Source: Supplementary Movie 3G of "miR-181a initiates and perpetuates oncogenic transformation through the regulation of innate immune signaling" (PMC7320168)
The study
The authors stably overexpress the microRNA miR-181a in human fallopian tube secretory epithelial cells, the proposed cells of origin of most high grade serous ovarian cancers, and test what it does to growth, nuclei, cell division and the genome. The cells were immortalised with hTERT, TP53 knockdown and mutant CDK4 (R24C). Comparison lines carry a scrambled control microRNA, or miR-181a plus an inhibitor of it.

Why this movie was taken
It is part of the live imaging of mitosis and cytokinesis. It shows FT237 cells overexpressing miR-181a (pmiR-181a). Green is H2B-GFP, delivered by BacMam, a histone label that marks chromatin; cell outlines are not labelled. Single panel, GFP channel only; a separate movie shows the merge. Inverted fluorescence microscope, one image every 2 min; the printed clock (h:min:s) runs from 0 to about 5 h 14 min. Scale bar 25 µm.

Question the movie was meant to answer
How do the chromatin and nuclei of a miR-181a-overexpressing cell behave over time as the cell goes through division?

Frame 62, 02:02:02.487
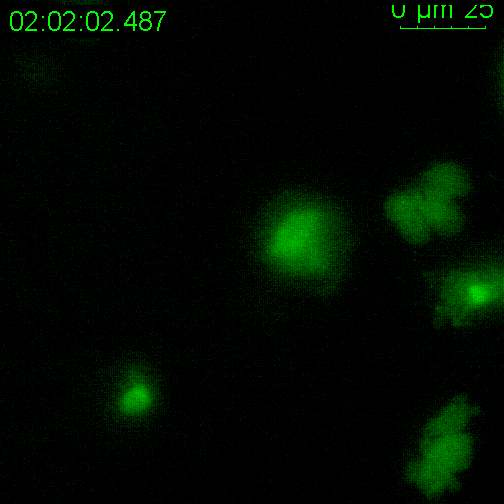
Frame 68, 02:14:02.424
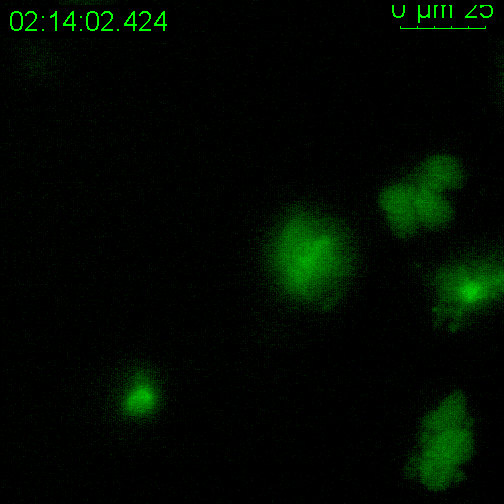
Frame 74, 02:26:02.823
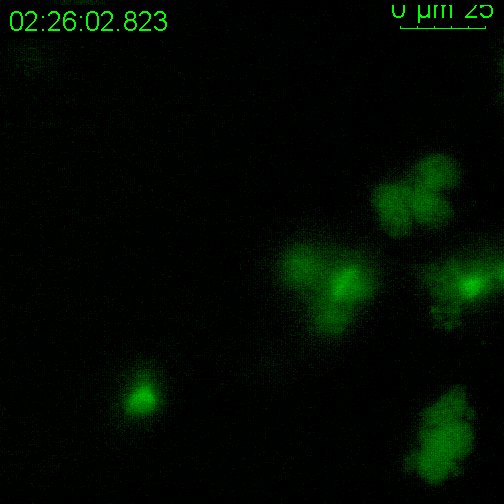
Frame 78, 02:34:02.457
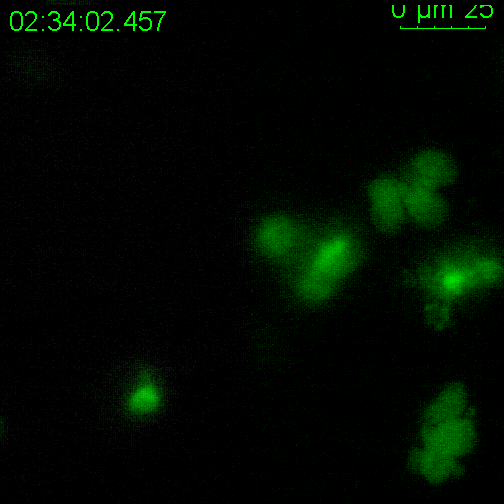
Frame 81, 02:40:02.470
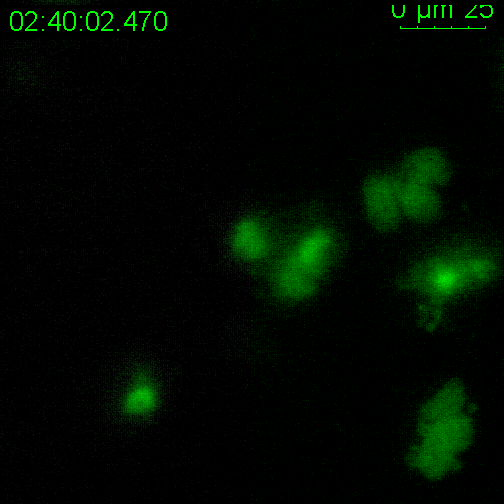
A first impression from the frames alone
Three-way anaphase in two steps: one chromatin mass leaves first, and the remaining bar splits minutes later. Frames: the three-cornered mass first gives one solitary mass and a bright bar (about frames 69-72). The bar then broadens, and a third, dimmer mass appears beside it by frames 73-74. The solitary mass ends about 18 µm away, while the other two stay about 10 µm apart. The notes cite paired phase contrast showing three lobes and later three bordered cells. Known: multipolar anaphase can be unsynchronised. Inference: the spindle may be an unequal tripole with two poles close together, from a split pole or incompletely clustered extra centrosomes. Alternatively, the third mass may only become visible as the cell tilts. The staging suggests a late pole split, or cohesin loss at different times on different plates, rather than three equal poles from the start.

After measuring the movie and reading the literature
Three-way split looks stepwise; true order unproven
In one dividing fallopian tube cell the third chromosome mass is seen clearly a few minutes after the first, but the furrow between the last two masses is already there when the first leaves, so the delay is more likely a blurred view of a turning cell than a real second step.

One cell is at issue, and the decisive tests (z-stacks, labelled poles, faster sampling) cannot be run on this movie. The cell rounds up, stays in mitosis about an hour and divides into three. Phase contrast shows three lobes, then three bordered cells each with a nucleus, and the paper prints this very cell as its example of multipolar cytokinesis in Fig. 3f.

Does it separate in two steps? By eye it seems so: at frames 69-71 a solitary mass stands at upper left and a bright bar at lower right, and a third blob is plain only at frames 73-75. The final distances, 17-19 µm to the solitary mass and 10-12 µm within the pair, agree with the first reader.

Two measurements speak against a late split of the bar. Its profile already needs two components 9.8-10.2 µm apart at frames 69-71, with the same brightness ratio as after the split. And the cell outline, smooth or with at most two dents through frame 69, has three or more at frames 70 and 71 at two of three thresholds. One of these lies between the two masses of the pair, away from debris. So all the cell's lobes are forming by the time the first mass leaves.

Others speak for it. No true dip appears in the bar before frame 74; at frame 72 the second component nearly vanishes; and spacing grows by 1-2 µm afterwards. Bar skew also rises. Two-dimensional fits before anaphase give similar spacings, so a two-component bar could be an uneven undivided plate. A furrow shows a lobe, not parted chromatids. Frame 77, after the split, also lacks a dip, so that test is weak either way.

I therefore favour, at 0.65, a roughly simultaneous three-way anaphase whose close pair is resolved late because the cell writhes and turns. Tilt and focus as the cause is inferred. A real second step stays possible (about 0.2). Late pole splitting, uneven cohesin loss and an unequal tripole have no direct support.

Repetition cannot be tested: in three other H2B movies, 4 of 4 anaphases seen are two-way.

If the steps are real, they are a known kind. PMC2289843 reports unsynchronised sister separation in more than half of multipolar mitoses, and one tripolar metaphase with two successive segregation events. The source paper reports the tripolar division but not its order. Interest is low.

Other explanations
1. True stepwise segregation, the bar being an undivided plate until frames 73-74. For: no dip before 74, lost second component at 72, small growth in spacing; unsynchronised sister separation is known in multipolar mitoses (PMC2289843). Against: two-component bar at 69-71 and pair furrow at frame 70. Late pole splitting or uneven cohesin loss as its cause is wholly untested. About 0.22.
2. Two-way anaphase with one bent or trailing set. For: pair still touching at frames 81-90. Against: three lobes, then three bordered cells each with a nucleus; the authors class it as multipolar cytokinesis. About 0.1.
3. Splice, saturation or bleaching. Against: a check. About 0.03.
Unequal tripole (two poles close): fits both the best reading and rival 1, but projection cannot separate pole spacing from tilt.

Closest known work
PMC2289843 (opened in passages; PLoS One 2008), nearest known: H2B-GFP time-lapse and FISH of multipolar mitoses in HEK293, WiT49 and SW480. It has a section 'Sister-chromatid separation is unsynchronized in multipolar mitoses' (59% and 55% of multipolar cells with only some probed centromeres separated) and shows a tripolar metaphase going through two successive segregation events to four nuclei. Same: uneven or successive segregation in multipolar mitosis. Differs: other cells, poles and centromeres labelled, no miR-181a. Left as new: only the cell type, n = 1, if the steps are real.
PMC7320168 (source, opened): reports and pictures this tripolar division, not its order.
PMC2719800 (abstract only): multipolar spindle poles coalesce in cancer cells. PMC6721694 (abstract only): multipolar divisions of polyploid cells after heat stress.

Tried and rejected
2D three-blob fit as proof: rejected, it also improves on two blobs before anaphase and gives similar spacings there. Integrated blob mass: rejected, swings between frames. Comparison with daughter plates in 3C and 3E: bar skew 0.18-0.51 against within 0.05, but those nuclei are 27-53% saturated, so not relied on. Phase threshold 170: rejected, leaks into halo and debris. First phase attempt stopped on a software error, redone in a check and tested at three thresholds in a check. Searches for asynchronous or stepwise tripolar anaphase and for miR-181a with multipolar mitosis gave no closer paper than PMC2289843.

